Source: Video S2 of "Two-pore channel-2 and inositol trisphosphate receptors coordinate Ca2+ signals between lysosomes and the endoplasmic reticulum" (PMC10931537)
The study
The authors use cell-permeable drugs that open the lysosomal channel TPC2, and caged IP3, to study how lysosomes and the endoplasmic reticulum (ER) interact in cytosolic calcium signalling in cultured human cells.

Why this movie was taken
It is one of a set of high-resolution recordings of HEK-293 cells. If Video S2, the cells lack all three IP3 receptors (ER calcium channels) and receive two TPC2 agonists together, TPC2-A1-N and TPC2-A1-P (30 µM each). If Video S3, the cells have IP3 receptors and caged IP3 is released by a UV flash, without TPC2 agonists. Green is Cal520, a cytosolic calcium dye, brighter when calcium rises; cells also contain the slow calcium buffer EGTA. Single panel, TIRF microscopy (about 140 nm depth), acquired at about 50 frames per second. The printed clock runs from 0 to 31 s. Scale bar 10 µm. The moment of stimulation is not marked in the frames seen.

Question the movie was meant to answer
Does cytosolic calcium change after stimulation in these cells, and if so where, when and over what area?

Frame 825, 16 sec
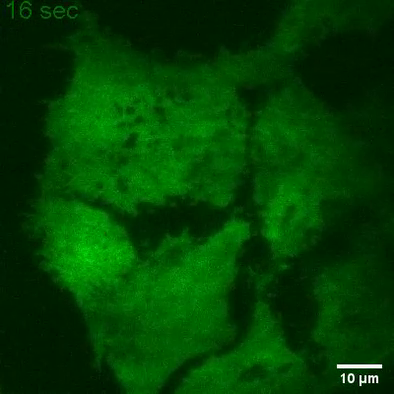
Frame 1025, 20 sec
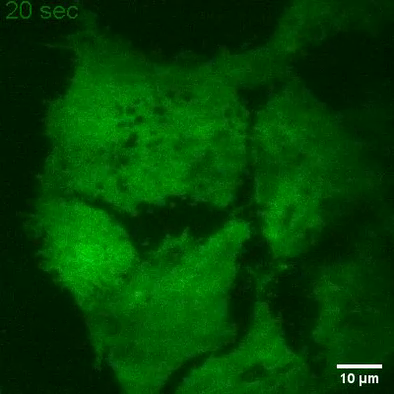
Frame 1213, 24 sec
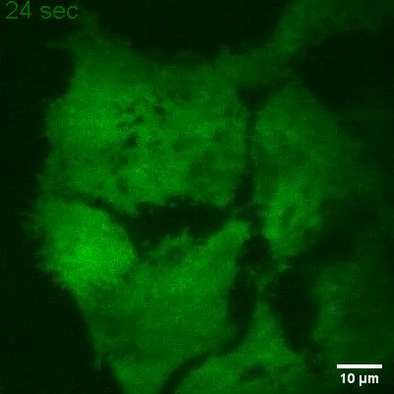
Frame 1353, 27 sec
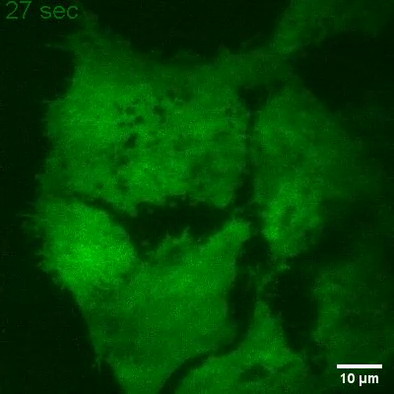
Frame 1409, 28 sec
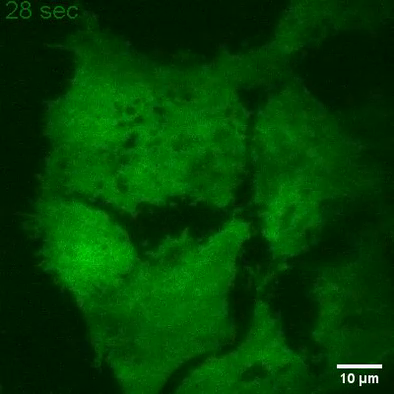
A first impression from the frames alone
The strongest site fires long bursts, rests about three seconds and fires again. Seen: the hotspot more than doubles Cal520 and reaches about 4 µm, holds for almost 0.4 s, and bursts on until about 19.3 s. It then fires again at 22.5-22.8 s and more weakly near 23.6 s; frames 915, 1143 and 1189 show it at one place. Inference: this is a fixed release unit with enough store to refire, and later bursts are smaller, as partial depletion or inactivation would produce. A single lysosome has a small volume, so repeated large releases would need fast refilling, several lysosomes, or supply from the ER or outside the cell. If these cells lack IP3 receptors, such puff-like bursts need another channel.

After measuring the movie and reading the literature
One calcium hotspot fires long, repeated bursts
In one cell lacking all IP3 receptors, a single fixed spot under the membrane turned calcium on for about a third of a second, kept flickering for two seconds, paused three seconds and fired again; what supplied the calcium was not tested.

The tests that would name the calcium source are missing: calcium-free bath, thapsigargin, a lysosome or ER label, TPC2 knockout, and raw unclipped data. What follows is one well-measured site, with its cause untested.

The cells lack IP3 receptors and received both TPC2 drugs; Fig 3C shows this exact field under that label. After about 17 quiet seconds, a spot in the lowest cell jumps to dF/F0 1.7, falls, then jumps again and stays on for about 0.4 s. Its centre is clipped by the display. Rings outside the clipped area step up and down within one or two samples, but the top is not level and drops near the end. With one sample per 59 ms, a long opening and a run of short puffs look alike. Partial bursts continue to 19.1 s; after 3.1 s of silence the site fires again at 22.2 and 23.2 s. Most bursts lie within about 0.3 µm, without drift.

The first reader saw partial depletion. Across nine bursts there is no ordered decline: the second is largest, and those at 19.1 and 22.2 s match the first. But mass does fall within the second episode, so depletion is not ruled out. The argument that one lysosome is too small is also weaker than it sounds. The assumed range for dye-bound calcium begins at 1.7e4 ions, which a 0.6 µm lysosome could hold; only turnover and other buffers strain it.

I favour a fixed channel cluster with a supply that is not soon exhausted, at about 60%. Several lysosomes, a non-IP3 ER channel and plasma-membrane entry remain about equal. The TIRF buffer contained 1.26 mM calcium, and TPC2-A1-N raises calcium in cells without any TPC.

Long events appear in 44 of 353 events across four films with TPC2-A1-N and 1 of 55 across two films without it. Against this, the stricter 0.6 s cut-off is not significant (p = 0.15), the triple-stimulus film is close to caged IP3 alone (9/125 against 1/25), events are not independent, and there is one film per condition. It is a lead.

The paper circles this spot in three time windows and reports brief mean rise and fall; the passages I read do not describe the long bursts. The nearest paper, on the first tuffs, also reports uniform kinetics. Long local events are known for IP3R2 and ryanodine receptors (abstract). What is new is small: one long, refiring site in cells without IP3 receptors, which averages would hide.

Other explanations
1. One lysosome with partial depletion or inactivation (first reader). For: smaller bursts within the second episode; low end of the ion budget; drop at plateau end. Against: the largest burst is the second; bursts at 19.1 and 22.2 s match the first in peak mass (40, 36 against 35). About 20%.
2. ER refilling through IP3 receptors in the pause. Against: knockout genotype; Garrity 2016 tested refilling at 5 min intervals and found IP3R antagonists had no effect in cells lacking IP3Rs. Very unlikely.
3. Plasma-membrane channel (Piezo1-like flicker, sparklet, membrane TPC2). For: TIRF depth, calcium outside, fixed site. Against: quiet for 17 s; long events lean to TPC2-A1-N films. Untested; Piezo1 flickers were read about in other cell types.
4. Several adjacent sites. For: 0.2 µm plateau shift, 0.6 µm split of two small events. Partly clipping.
5. Blended short puffs. Cannot be excluded at 59 ms.
6. Artefact. Clipping is real; drift, bleaching, frame-wide flash and a moving particle are not supported.

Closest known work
Nearest: PMC9346130 (opened), the first tuffs in WT HEK: same drugs, dye and TIRF; brief, uniform kinetics. Left as new: a description of one long, refiring site in knockout cells.
PMC6127726 (opened): HEK puffs about 30 ms; IP3R2-only cells average 63 ms with a tail of very long events. Differs: needs IP3 receptors.
PMC12446622 (opened): TPC2-A1-N raises calcium without TPCs, mainly from the ER, partly without IP3 receptors; whole-cell Fura-2.
PMC6685976 (opened): Piezo1 membrane flickers in other cells.
PMC8140081 (opened): NAADP-AM local events above 2 dF/F0 in beta cells with thapsigargin and no outside calcium; very brief.
PMC4909396 (opened): ER refills lysosomes.
PMC4701461 (abstract only): RyR sparks of hundreds of ms to seconds are widely observed.

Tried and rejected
Ordered decline over all bursts: not found, though the second episode does decline. Drift, bleaching, moving particle: not supported. Duplicate frames: none. Clock reading from pixels: unreliable. Channel-like amplitude levels: suggested by a level run at frames 940-949 but no test for discrete levels was run, so not claimed. Absolute calcium content: cannot be calibrated from a clipped 8-bit movie. No dark vesicle visible at the site. Total active time is not special: sites in S1 and S4 reach 2.5-3.0 s, against 2.5 s here.

